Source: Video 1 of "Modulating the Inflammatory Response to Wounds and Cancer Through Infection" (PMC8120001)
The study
The authors film neutrophils and macrophages in the flank skin of live, anaesthetised zebrafish larvae and use automated tracking to measure how they behave near wounds and near cells expressing a human oncogene (HRASG12V), with or without bacterial infection.

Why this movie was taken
It compares lesion types without infection, at 6 days post-fertilisation. Columns: needle-stick local wound (LW) filmed 0.5-2.5 or 4-6 hours post-wounding (hpw); unwounded control with healthy goblet cells (HCs, kita:mCherry); pre-neoplastic goblet cells (PNCs, kita:HRASG12V-GFP). Top row: confocal; neutrophils magenta (lyz:DsRed), macrophage nuclei green (mpeg1:nls-Clover); in PNCs the large green cells are pre-neoplastic. The grey background is probably transmitted light. Middle row: software outlines and tracks of neutrophils; bottom row: those of macrophage nuclei. White lines are lesion or goblet-cell margins. Track colours are not explained. Frames 2 min apart; clock 0-120 min from the start of filming. No scale bar visible.

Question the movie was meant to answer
How do neutrophils and macrophages move, and how do they interact with each lesion type, over two hours?

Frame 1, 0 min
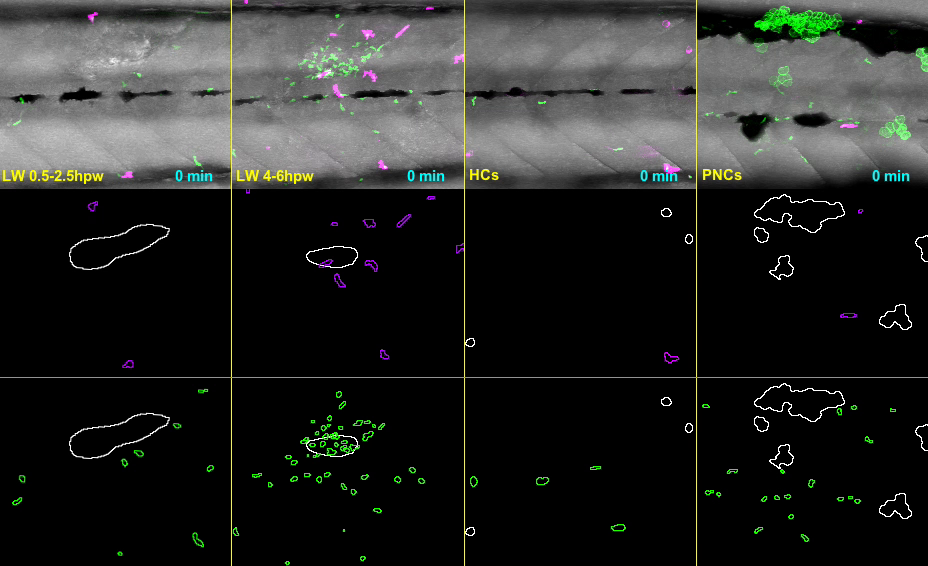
The larval flank is a thin two-layered epidermis over chevron-shaped muscle blocks, patrolled by two kinds of innate phagocyte: fast-moving neutrophils (lyz:DsRed) and generally slower macrophages, seen here by their nuclei (mpeg1:nls-Clover). In other zebrafish work, damaged epithelium releases hydrogen peroxide, ATP and chemokines that draw neutrophils within minutes, while macrophages gather over hours to clear debris and support repair. HRASG12V-expressing skin cells are also known to attract leukocytes, partly through hydrogen peroxide, without any puncture. The experiment asks whether an oncogenic clone engages these cells as a wound does.

The fresh wound has barely been answered yet: the disrupted tissue holds no outlined leukocyte, with two neutrophils at a distance and a few macrophages scattered, one close to its tip. By 4 hours, in what is probably another larva, recruitment is well advanced, with dozens of macrophage nuclei packed in and around the wound and several neutrophils nearby, one overlapping its margin. Healthy goblet-cell skin shows sparse surveillance, one outlined neutrophil and four macrophages. The pre-neoplastic cells have formed clusters, the largest along the dorsal side, yet the more numerous macrophages lie mostly between them, many near the horizontal midline, with only two neutrophils outlined. A single frame cannot show whether any are being attracted.

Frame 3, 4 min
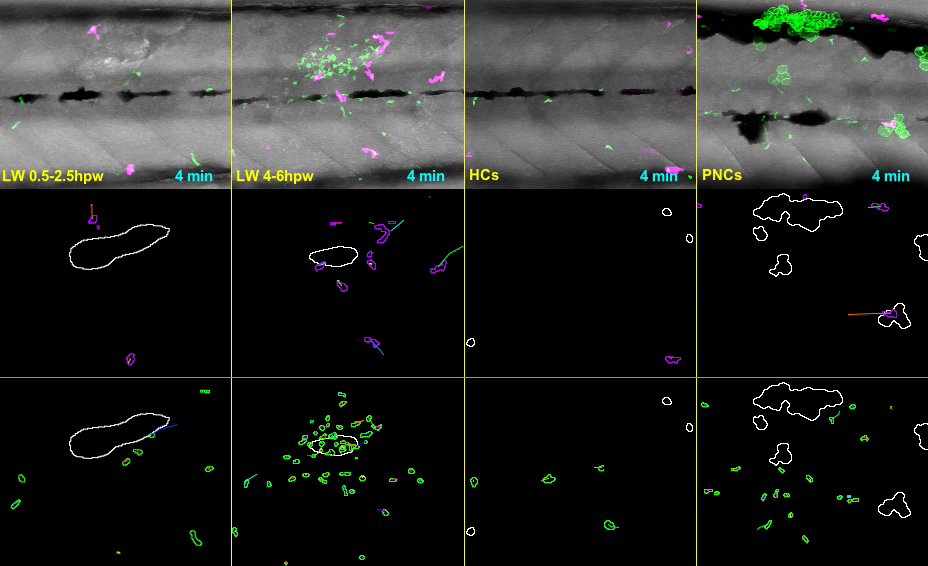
Neutrophils are making directed runs toward both older wounds and oncogenic cells, while unwounded skin shows nothing similar. One neutrophil beside the pre-neoplastic cells runs almost straight for more than a cluster's width and now overlaps the ventral cluster. It may be following a signal from the clone, perhaps hydrogen peroxide, which attracts leukocytes to such cells in other work (PMC3001901), though a chance encounter is possible and overlap in projection does not prove contact. At the large dorsal cluster the traffic is mixed: one neutrophil runs posteriorly away from it and a macrophage moves off its edge, while another, smaller neutrophil body appears at its dorsal margin. Attraction is therefore not uniform.

Around the 4-hour wound, three outlying neutrophils close in from different sides, a better sign of a wound-centred gradient, while those already beside it barely advance. The packed macrophage nuclei mostly hold position, as expected of cells retained for clearance.

At the fresh wound, the macrophage nearest the tip has reached the margin, and the dorsal neutrophil edges toward it. In healthy skin, the neutrophil stays put and macrophages shift only slightly.

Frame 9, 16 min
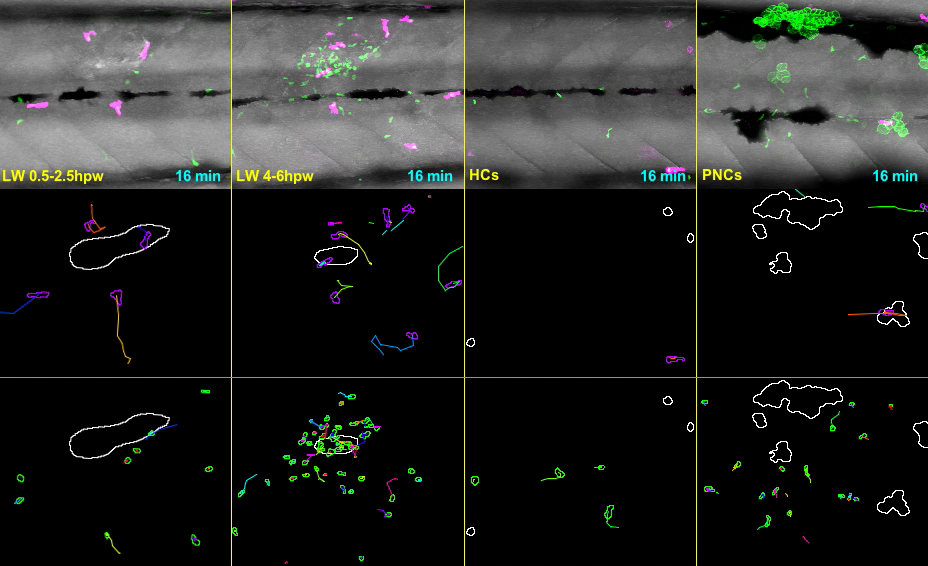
The fresh wound is now being answered by neutrophils, while neutrophils at the older wound no longer share a direction. In the fresh wound, a ventral neutrophil lingers for several minutes, then runs almost straight to the horizontal midline, and a second enters from one side and heads toward the wound. Another appears at the dorsal margin by 8 min, with no visible approach, so it probably rose from deeper tissue, and by 14-16 min it is inside near the tip, while a companion turns back just outside. Directed runs from different sides suggest a wound-derived attractant, perhaps hydrogen peroxide or chemokine. Macrophages have not followed: one still sits at the margin.

At the 4-hour wound, the outlying neutrophils I described as closing in have turned or moved away, so that evidence for a persistent gradient is weaker. One skirts the margin to its dorsal side; another remains on it. This mix may reflect fading attraction or reverse migration.

The neutrophil on the ventral pre-neoplastic cluster crosses to its far side by 8 min and doubles back, suggesting retention or local probing. The one that left the dorsal cluster keeps to the dorsal edge of the flank and passes well above the posterior cluster, so it is not obviously visiting it. In healthy skin the neutrophil stays put, but two macrophages make short runs, so baseline patrolling is not zero.

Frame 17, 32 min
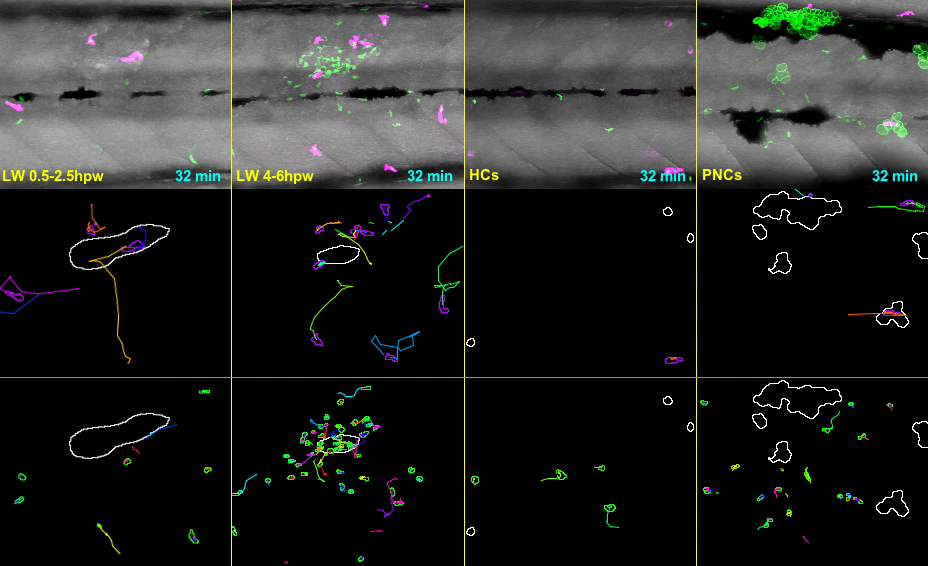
Inside the fresh wound, neutrophils are now gathering. The ventral neutrophil crosses the midline, reaches the broad end of the damaged tissue, pauses briefly, then runs along the wound to the neutrophil already there, and by 30-32 min the two overlap in one elongated mass. The first may be relaying a signal; at zebrafish tail wounds, leukotriene B4 signalling supports later neutrophil recruitment around a pioneer cell (PMC8298094), but two cells are not a swarm and local wound cues could suffice. The neutrophil I described as heading toward the wound instead passes below it and turns back, so proximity does not guarantee capture. The macrophage at the margin is no longer outlined, and no others gather.

At the older wound, one neutrophil makes a long ventral run away, consistent with reverse migration, while others mill dorsally and one stays at the margin. Macrophages remain densely packed.

One neutrophil stays on the ventral pre-neoplastic cluster, strengthening the case for retention. From about 20 min a small neutrophil body also holds still at the dorsal margin of the large cluster, a second possible case, though it lies near the field edge and may be only partly seen. Macrophages still do not converge. The healthy-skin neutrophil remains almost stationary.

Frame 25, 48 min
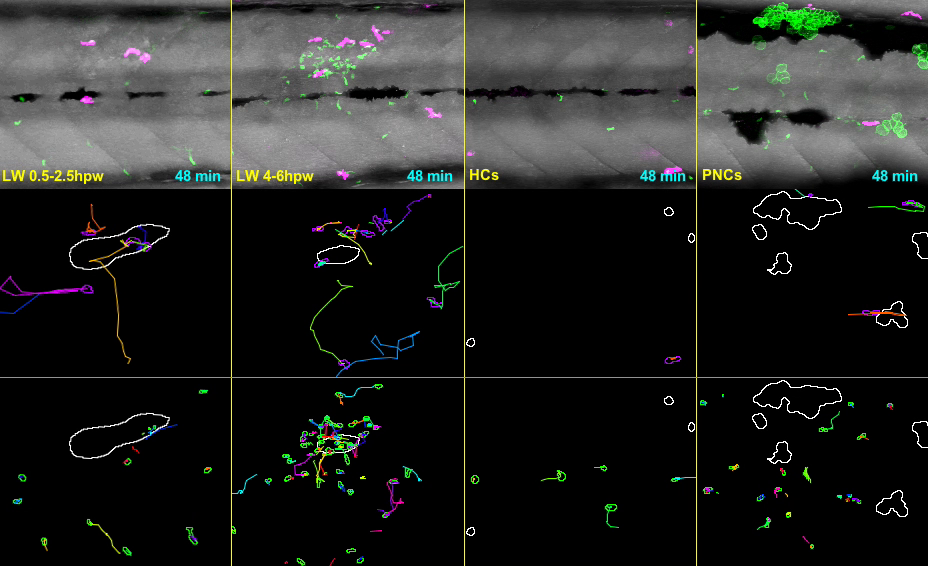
Neutrophils are being retained in the fresh wound more than they are accumulating there. The two that overlapped at 32 min separate by about 38-40 min, then jostle side by side in the damaged tissue without leaving. With no third cell joining, the idea of relay signalling gains no support; local damage cues or debris are probably enough to hold them. The neutrophil that had turned back now returns along the horizontal midline, retreats and advances again to below the wound, perhaps steered by tissue structure or a weak gradient. Small macrophage-marker objects reappear beside the paired neutrophils, too fragmentary to call recruitment.

At the older wound, one neutrophil leaves the field ventrally and another continues away, while others linger dorsally and one stays at the margin among persistent macrophages.

After more than half an hour over the ventral pre-neoplastic cluster, its neutrophil has drawn most of its body back along its approach path, but its front end still reaches the margin. That weakens the case for firm retention and favours local probing rather than departure. The small neutrophil body at the dorsal cluster has not moved. The healthy-skin neutrophil still hardly moves.

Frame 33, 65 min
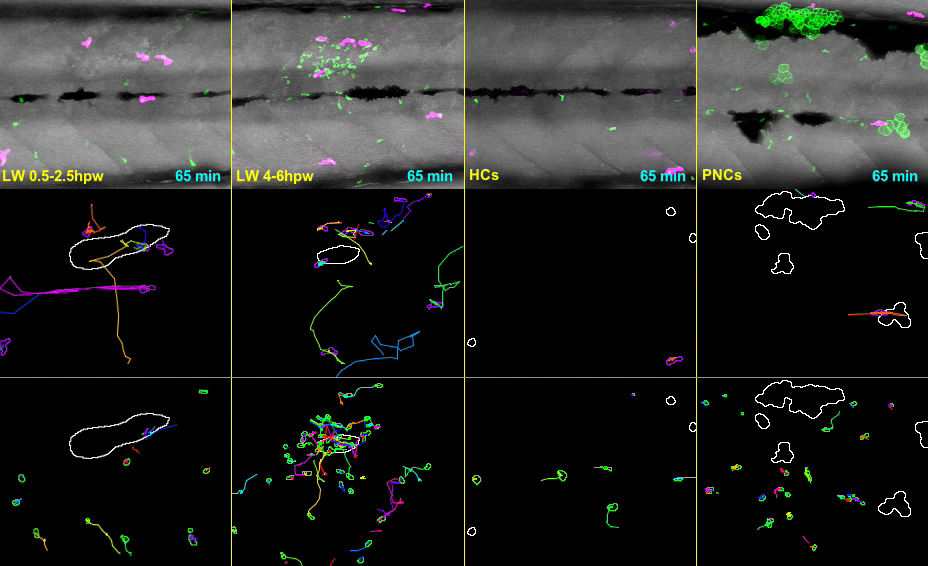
At the fresh wound, neutrophil capture is proving reversible. The pair keeps jostling in the damaged tissue until about 59 min, then one crosses the margin near the tip by 63 min and is outside at 65 min. This weakens my retention reading: the cell may be leaving or only making an excursion. The neutrophil below the wound shuttles along the horizontal midline, forward to about 53 min, back until 59 min, then forward again. Repeating one line without turning toward the wound favours guidance by tissue structure, probably the myoseptum, over a strong gradient. Another neutrophil enters ventrally, but macrophages still do not gather.

At the older wound, a neutrophil leaves along the dorsal side, while the ventral one I described as continuing away has turned partly back. One macrophage moves ventrally out of the persistent pack, so its residents are not all fixed.

The neutrophil near the ventral pre-neoplastic cluster has returned to its edge, supporting repeated probing. The healthy-skin neutrophil stays put.

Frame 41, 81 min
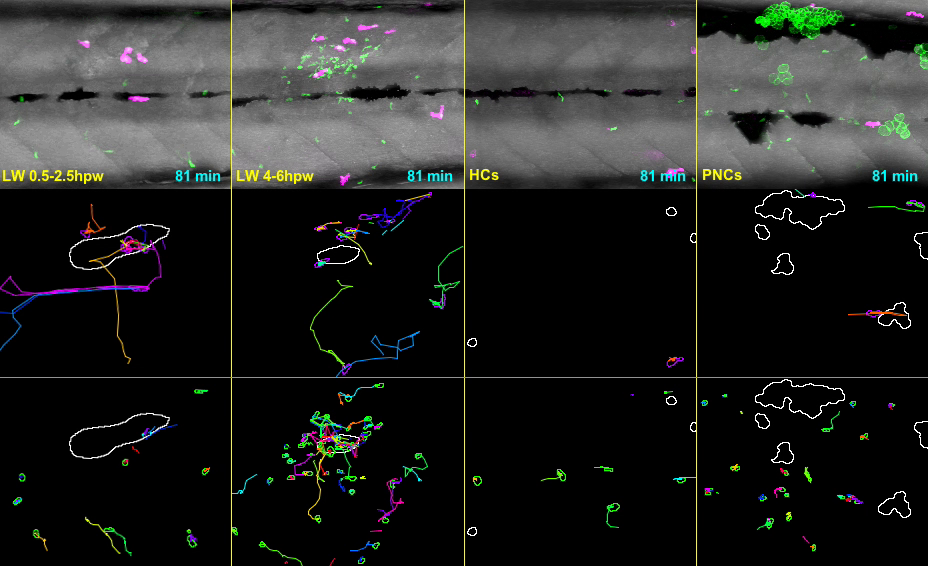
A third neutrophil has now joined the fresh-wound group, so recruitment there is continuing. The neutrophil I saw outside near the tip rejoins its partner by 67-71 min, so that exit was an excursion. Meanwhile the midline shuttler stops reversing, turns dorsally at about 67 min, reaches the tip side by 75 min and settles beside the pair by 79-81 min. Its turn toward the wound revises my view that tissue structure alone steered it: the myoseptum probably channels travel, while a wound or neutrophil-derived cue may draw cells off it. Relay signalling is plausible again, but unproven. The ventral entrant then runs quickly along the same midline path to below the wound, strengthening the case for structural guidance. Macrophages still do not gather.

At the older wound, the ventral neutrophil resumes its departure to the field edge, while another comes in along the dorsal exit route, possibly the cell that left. Macrophages remain packed.

The neutrophil beside the ventral pre-neoplastic cluster backs off only slightly, and the healthy-skin cell stays put.

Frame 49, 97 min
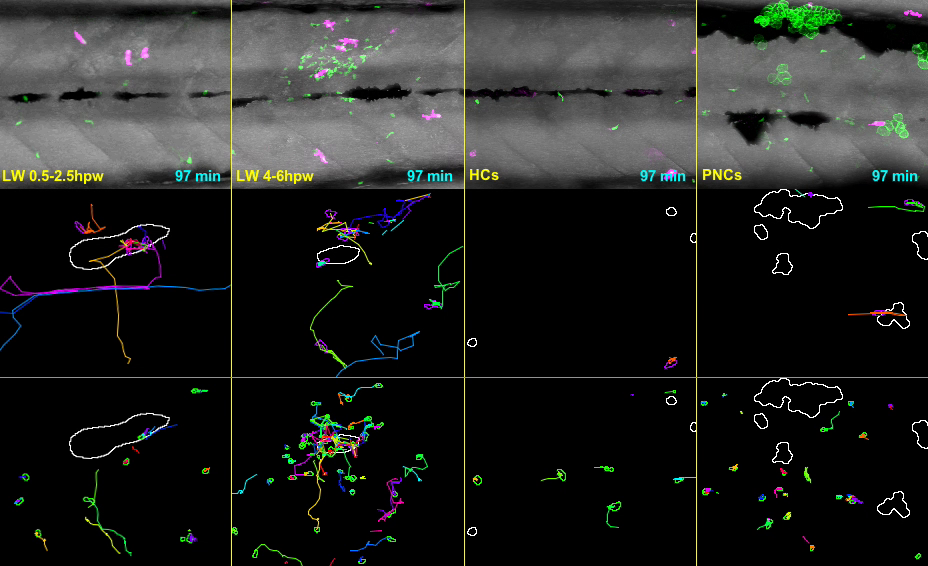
The fresh wound's pull on neutrophils looks short-ranged or weak. The neutrophil that had run along the horizontal midline to below it passes straight on and leaves the field by about 91 min, without turning toward the group. This supports guidance by tissue structure, probably the myoseptum, and argues against a strong relay signal reaching that far. The cells already in the damaged tissue stay and change shape, though only two bodies are now distinct, so the third may be overlapping or gone. A macrophage climbs from the ventral flank toward the midline from about 89 min, possibly a late response, but one cell could be patrolling.

At the older wound, the incoming dorsal neutrophil joins those above the macrophage pack by about 91 min, and another extends dorsally at 97 min. The ventral neutrophil turns back from the field edge along its old path, so the departure I described was reversible and reverse migration is less certain.

The neutrophil beside the ventral pre-neoplastic cluster edges back to its margin. The healthy-skin neutrophil stays put.

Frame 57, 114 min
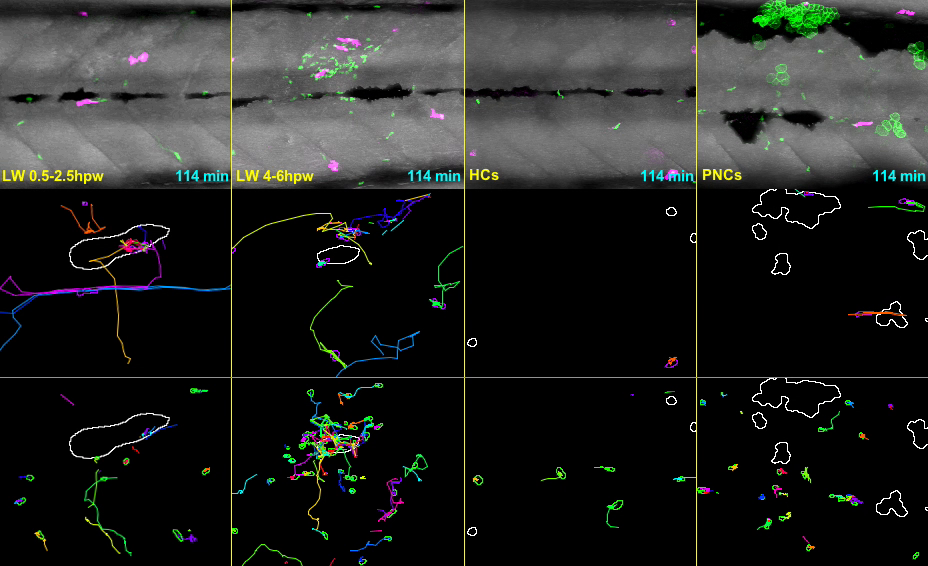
Around the fresh wound, neutrophils are again passing by rather than joining the group. One enters along the horizontal midline by 104 min, at the end where the last passer-by left and probably the same cell, and by 114 min has run back beneath the wound without turning toward it. This repeat favours the myoseptum as a two-way track and further weakens any long-range relay signal. A dorsal neutrophil just outside the margin also withdraws to the dorsal field edge by about 106 min, while those inside stay, overlapping and separating. The climbing macrophage reaches the midline near 106 min but does not visibly enter the wound.

At the older wound, a dorsal neutrophil breaks away after 97 min and runs nearly straight to the field edge by 112 min, consistent with reverse migration, though it could return like others. The ventral one keeps shuttling; macrophages stay packed.

The neutrophil beside the ventral pre-neoplastic cluster backs off along its approach path again, another reversible contact. The healthy-skin neutrophil stays put.

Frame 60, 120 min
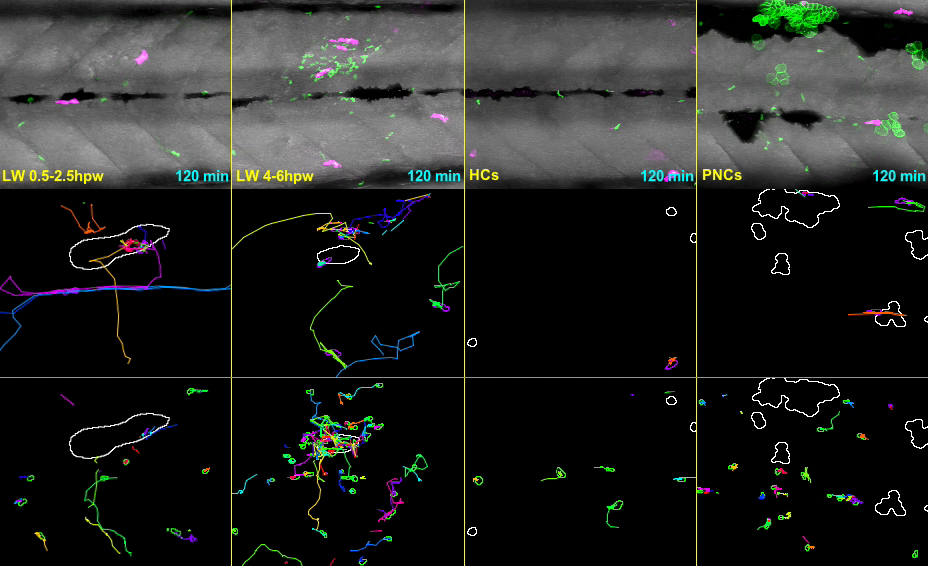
At two hours, the clearest difference between lesions is still how neutrophils behave: the oncogenic cells keep a few neutrophils close without drawing in more. The neutrophil that had backed clear of the ventral pre-neoplastic cluster advances again along the same line and is at its margin by 120 min, while the small neutrophil body at the dorsal margin of the large cluster still holds its place. Long contacts fit earlier work, in which neutrophils touched such cells for under a minute to more than 90 min (PMC4585460). The returns suggest a weak local cue, though a tissue track could also set the path, and two cells are few. Macrophages still do not gather around these clusters.

In the fresh wound, the retained neutrophils draw into one compact body, most likely by overlapping, so their number is uncertain. The midline neutrophil ran fast beneath the wound until 114 min, then slows sharply under its broad end and almost stops by 120 min without turning toward it. The dorsal one is no longer outlined after 114 min. No macrophage influx has followed.

At the older wound, the neutrophil that ran to the field edge is gone by 116 min without returning so far, consistent with reverse migration. Others linger beside the packed macrophages, which suggests inflammation is only partly resolving. The healthy-skin neutrophil hardly moves.

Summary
Damaged skin draws neutrophils within the first hour, probably through short-range local cues, while macrophages probably accumulate later and stay. No leukocyte is outlined inside the fresh wound at 0 min, about half an hour after wounding. One neutrophil reaches its dorsal margin by 8 min and is inside near the tip by 16 min, a second joins it by 32 min, and a third is beside them by 79-81 min. One leaves at 63-65 min but returns by 67-71 min, and others pass beneath along the horizontal midline without turning in. By 120 min the remaining neutrophils overlap in one mass, and no macrophage influx has followed.

At 4-6 hours, dozens of macrophage nuclei stay packed at the wound throughout, although a few move out. Neutrophils linger dorsally or shuttle, and one runs to the field edge between 97 and 112 min, consistent with reverse migration.

One neutrophil reaches a pre-neoplastic cluster by 4 min, overlaps it until about 36 min, then hovers at its margin, clearly detached only at about 108-118 min. A small neutrophil body sits at the dorsal margin of the largest cluster from about 20 min to the end. Macrophages do not gather there. In healthy skin the one outlined neutrophil hardly moves.

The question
The movie answers this partly. It shows clear differences in behaviour: neutrophil entry and local jostling at the fresh wound (16, 32, 65 and 81 min), macrophage packing with mixed neutrophil lingering and departure at the older wound (0, 97 and 112 min), prolonged or repeated neutrophil contact with oncogenic cells (4, 32, 65 and 120 min) and little neutrophil movement in healthy skin (all frames). Most macrophages move short distances, with exceptions: one leaves the older wound's pack (48-57 min) and one climbs toward the fresh wound (89-106 min). The movie cannot establish typical behaviour, because each condition is probably one larva. In another sterile fresh wound in the paper's Movie 2 (3 dpf), neutrophils also enter and several macrophage nuclei are inside by 120 min, so the missing macrophage influx here may not be general. The pre-neoplastic recording reappears, framed differently, as the systemic-injection control in Movie 5 (2 days post-injection), so this larva was probably control-injected rather than untouched. Projected overlap does not prove contact, no attractant is measured, and macrophage nuclei do not reveal reaching processes or engulfment.

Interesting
First, neutrophils reuse one straight midline path below the fresh wound in both directions (53-120 min), and neutrophils in the Movie 2 control also run along the midline and turn off it into the wound. The neutrophil at the ventral pre-neoplastic cluster shuttles on one line, level with a dark, probably pigmented stripe. The myoseptum may guide both, making those visits partly incidental. Yet in the more posterior view in Movie 5 that cell never continues past the cluster, which favours a local cue. I am fairly confident of the shared paths, less of their cause. Label the myoseptum, image in three dimensions, and compare clusters on and off it.

Second, neutrophil capture is short-ranged and reversible: one leaves and rejoins, one turns in from the midline, and others pass by. Local wound cues or neutrophil signals could explain this; at zebrafish tail wounds, clusters that form and dissolve within an hour, and larvae with no swarm, are both known (PMC8298094). Confidence is moderate, from few cells. Block leukotriene B4 or hydrogen peroxide signalling and measure turning against distance.

Third, dark areas at 0 min cover roughly four times more of the flank in the oncogenic larva than in the other columns. Larvae expressing HRASG12V under kita are known to be hyperpigmented by 3 days, with enlarged and misplaced melanocytes (PMC3000817), so expanded melanophores are the likely cause. Confidence is moderate, since framing and individual variation remain. Because transformed melanocytes also recruit neutrophils (PMC3001901), leukocyte positions here may not reflect goblet cells alone. Label melanophores and score contacts with each cell type.

